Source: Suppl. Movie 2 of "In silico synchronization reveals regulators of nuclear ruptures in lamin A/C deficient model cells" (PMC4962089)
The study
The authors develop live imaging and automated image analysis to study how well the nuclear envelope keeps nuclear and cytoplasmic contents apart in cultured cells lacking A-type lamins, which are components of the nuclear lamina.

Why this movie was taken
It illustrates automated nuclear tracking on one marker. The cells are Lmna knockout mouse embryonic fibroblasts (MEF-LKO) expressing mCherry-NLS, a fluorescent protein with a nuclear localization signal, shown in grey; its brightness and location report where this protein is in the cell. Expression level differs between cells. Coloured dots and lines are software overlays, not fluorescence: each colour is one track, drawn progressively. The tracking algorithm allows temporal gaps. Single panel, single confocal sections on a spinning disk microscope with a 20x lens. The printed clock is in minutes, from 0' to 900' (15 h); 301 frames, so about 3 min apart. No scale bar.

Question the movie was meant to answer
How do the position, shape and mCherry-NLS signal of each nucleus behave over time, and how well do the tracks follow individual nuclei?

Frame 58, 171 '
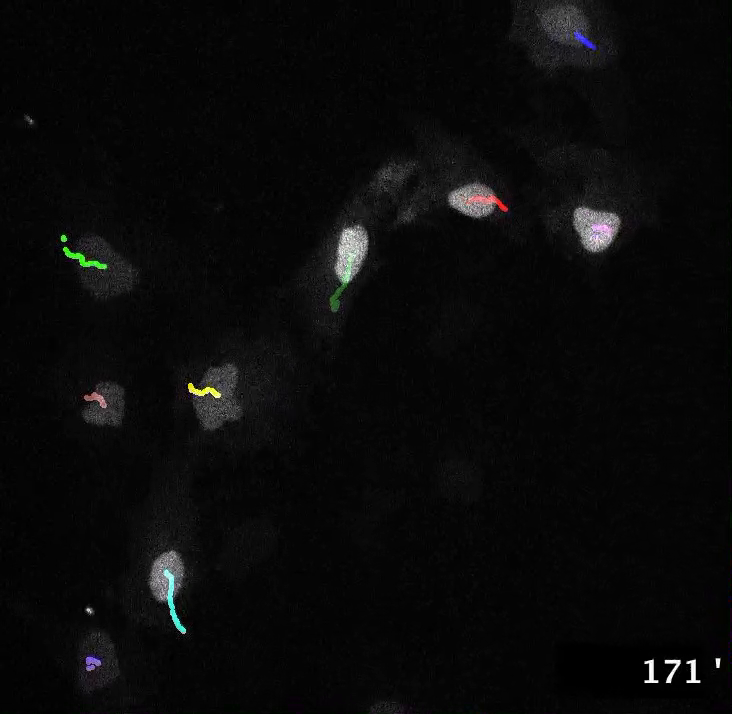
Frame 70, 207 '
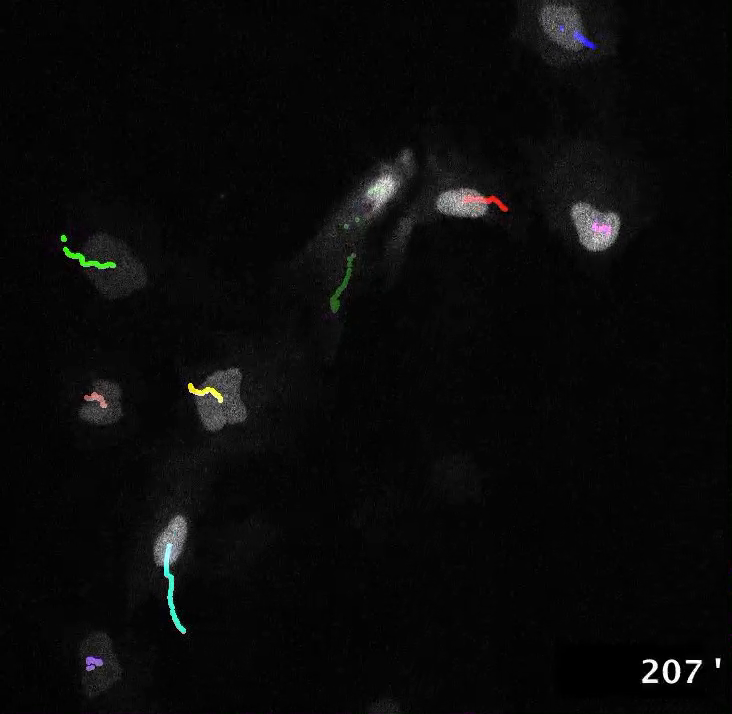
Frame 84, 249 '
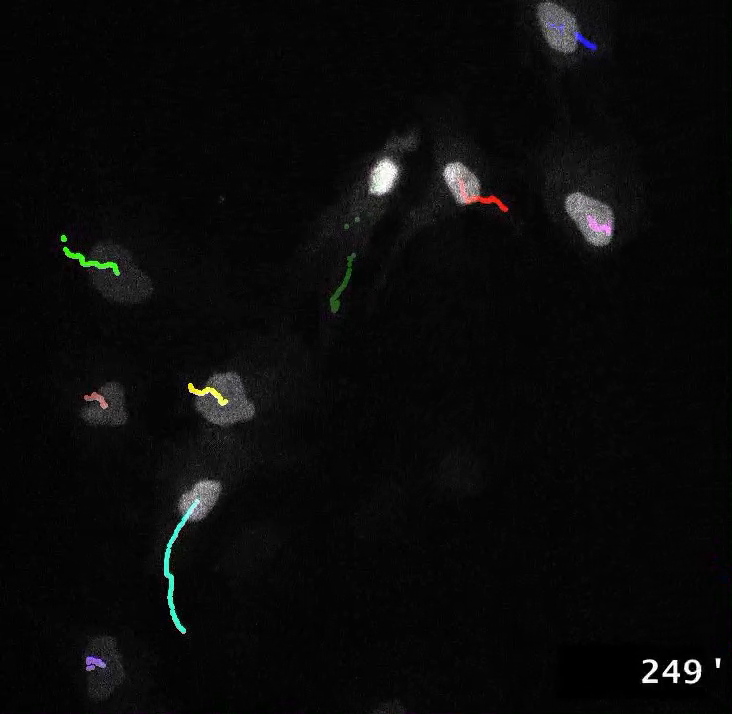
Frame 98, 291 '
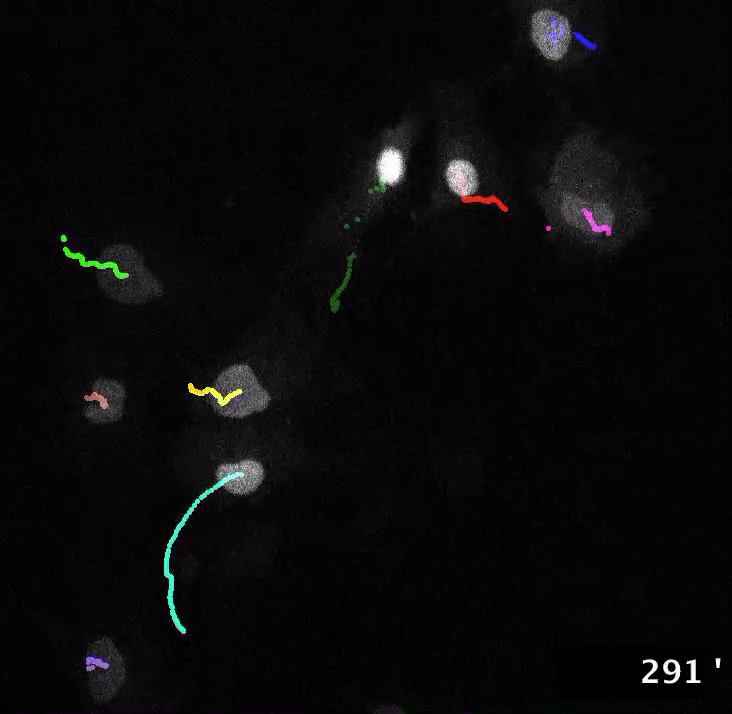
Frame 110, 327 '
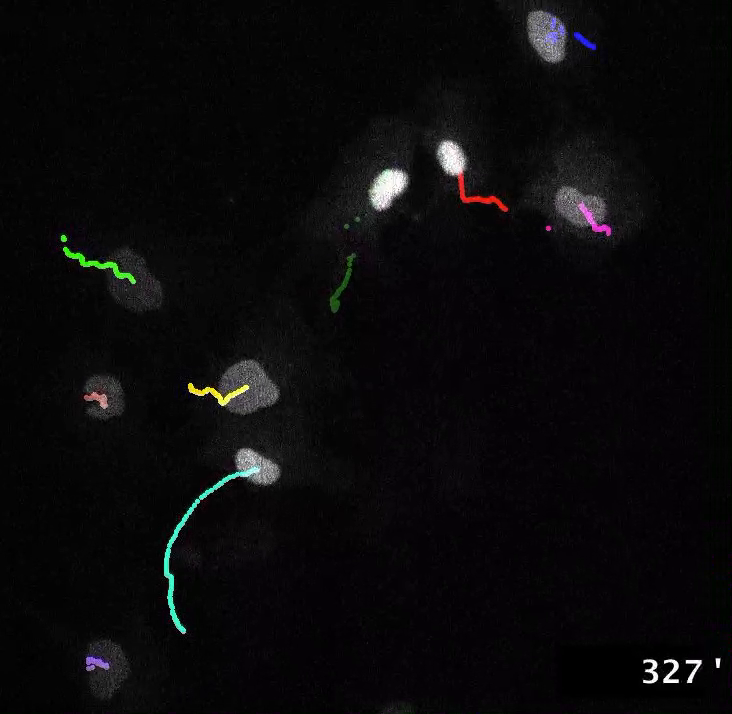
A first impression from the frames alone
Nuclei are lobed soon after rupture and smooth out as they refill. The broad nucleus returns after its first rupture as a cross-like, multi-lobed profile (about 153-207'), then becomes diamond-shaped and smooth by about 327' as mCherry-NLS recovers. It is two-lobed at 753' and rounder by 900' after its second rupture. The rightmost nucleus is cleft while refilling at 327', smooth by about 411', and lobed again at 900' after its second loss. This could mean that rupture deflates the nucleus and import re-inflates it, so outline would report nuclear pressure. The topmost and lower-left nuclei do not show it clearly, and lobing also occurs without rupture.

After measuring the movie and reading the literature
Some burst nuclei look lobed, then smooth out
After bursting, nuclei lacking A-type lamins were more lobed in 4 of 11 measurable events, no different in 5 and less lobed in 2, so a lobed outline does not reliably show that a nucleus has lost pressure.

The causal question needs nuclear volume through each rupture and a test with import blocked. Neither can be done with these single optical sections, so cause stays untested. What can be tested is whether the outline follows rupture and refilling, and mostly it does not.

In this movie of mouse fibroblasts lacking A-type lamins, a nuclear reporter escapes at rupture and returns over hours. The broad nucleus comes back four-cornered and becomes smooth. Its solidity falls from 0.935 to 0.905 and rises to 0.965, and its second rupture is similar. Dimming smooth nuclei to the same contrast does not produce such lobes after the first 20-30 minutes. The rightmost nucleus also smooths after its first rupture, though it was hardly more lobed than before.

Counted over all ruptures I could score, the rule fails. Of 11 ruptures in six nuclei across three movies, solidity was lower 30-60 minutes later in four, unchanged in five and higher in two. The rightmost nucleus was a dumbbell before its second rupture, and the Movie S3 nucleus was lobed before and smoother after. The broad nucleus was also lobed at the start and again at 400-500 min, full of reporter and without rupturing. In Movie S1 the most lobed moment came when the nucleus had nearly refilled, pressed by a dark round body. Within this movie the fall is no larger than at random times (p=0.31), while the later smoothing is modest (p=0.018).

One measurement favours the first reader. Projected area dips and regrows in six of ten events with late data, including both in the dim lower-left nucleus. In the other four it does not, and the rightmost nucleus keeps shrinking as it refills. Deflation may therefore occur in some ruptures, but lobing does not report it.

The best-supported view is that these soft nuclei deform before, during and after rupture. The authors report greater shape fluctuation in rupture-prone nuclei and local contraction after rupture. Their Suppl. Fig. S3b even pictures one human nucleus notched after rupture and oval by one hour, and Suppl. Fig. S1 shows this very movie; I found no comment on smoothing. Katiyar and colleagues already read loss of convexity at rupture as lost pressure, in lamin-mutant cells on microposts. What is left as new is small: smoothing that accompanies refilling in some ruptures, without A-type lamins or obstacles.

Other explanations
1) Deflation and re-inflation by import (finder's reading): about 30% as a real contributor. For: projected area falls about 5% or more and later regrows in 6 of 10 events with late data: broad x2 (early/pre 0.907, 0.936; late/early 1.05, 1.11), lower-left x2 (about 1760 to 1630 to 1745; about 1760 to 1430 to 1750-1800, dim), S1 second (2402, 2035, 2314), S3 (13,860, 13,044, 16,394). Against: not in the other 4 (topmost x2, rightmost first, S1 first); the rightmost shrinks from 1469 to 1272 as N/C climbs 2.4 to 5.3; S1 area grows after its first rupture while N/C is still low. Mean late/early area over 5 events of this movie is 0.99 (p=0.59); the early fall is 0.925 (p=0.023), partly because the rightmost was stretched beforehand. Area dips go with lobing in the broad nucleus but not in S1 second or S3. Area in one section is not volume.
2) Local contraction at the rupture site (the authors' explanation): about 35% as a contributor. For: Fig. 3 and Suppl. Fig. S3b,c show it with a chromatin label; in S3b the nucleus is notched within minutes and oval again by 01:00. Against: in Movie S3 the outline gets smoother; no chromatin label in this movie.
3) Low contrast or segmentation: explains only the first 20-30 min and the dim lower-left first event.
4) Focal-plane change or tilt: possible, not testable.
5) Track overlay: masked, and lobes occur where no line lies.
Contributors overlap, so probabilities do not sum to 1.

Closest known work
Nearest, opened: PMC9376816 (Katiyar 2022, passages). In Lmna-/- MEFs expressing a lamin A mutant on microposts, rupture 'coincided with an apparent transient loss of pressure, as evident from regions of near-zero and negative curvatures' and loss of oval shape; Lmna-/- nuclei without it are read as lacking surface tension and pressure. Same: outline loses convexity at rupture, read as pressure loss. Different: obstacles and a re-expressed lamin. Left as new: only that smoothing can accompany reporter refill in some nuclei without A-type lamins and without obstacles.
PMC4962089 (source, opened): deformation after rupture, and one pictured recovery of shape (Suppl. Fig. S3b).
PMC10308086 (passages opened): lamina folds when nuclear and cytoplasmic pressures are equal; model, no rupture series in the passages read.
PMC10933478 (passages opened): area and solidity in a rupture screen; median area did not correlate with rupture frequency.
PMC12356907 (abstract only): nuclear transport sets osmotic pressure and nuclear volume.

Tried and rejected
A check returned no output and was rewritten as a check. Whole-track solidity-N/C correlation is inconsistent (0.33, 0.51, 0.15; -0.07 in the cyan nucleus without a comparable drop). My first draft missed the lower-left nucleus; it was measured afterwards and its area supports deflation while its scorable solidity does not support lobing. It was not put into the circular-shift test. Green, brown, red and dark-green nuclei were not measured. Events come from 6 nuclei, so they are not independent. S1 appears to hold frames at marked ruptures, so its times are approximate. H2B mean in S1 drops at each rupture, so only its outline was used. Searches cover titles and abstracts only and found no paper aligning solidity to refill.

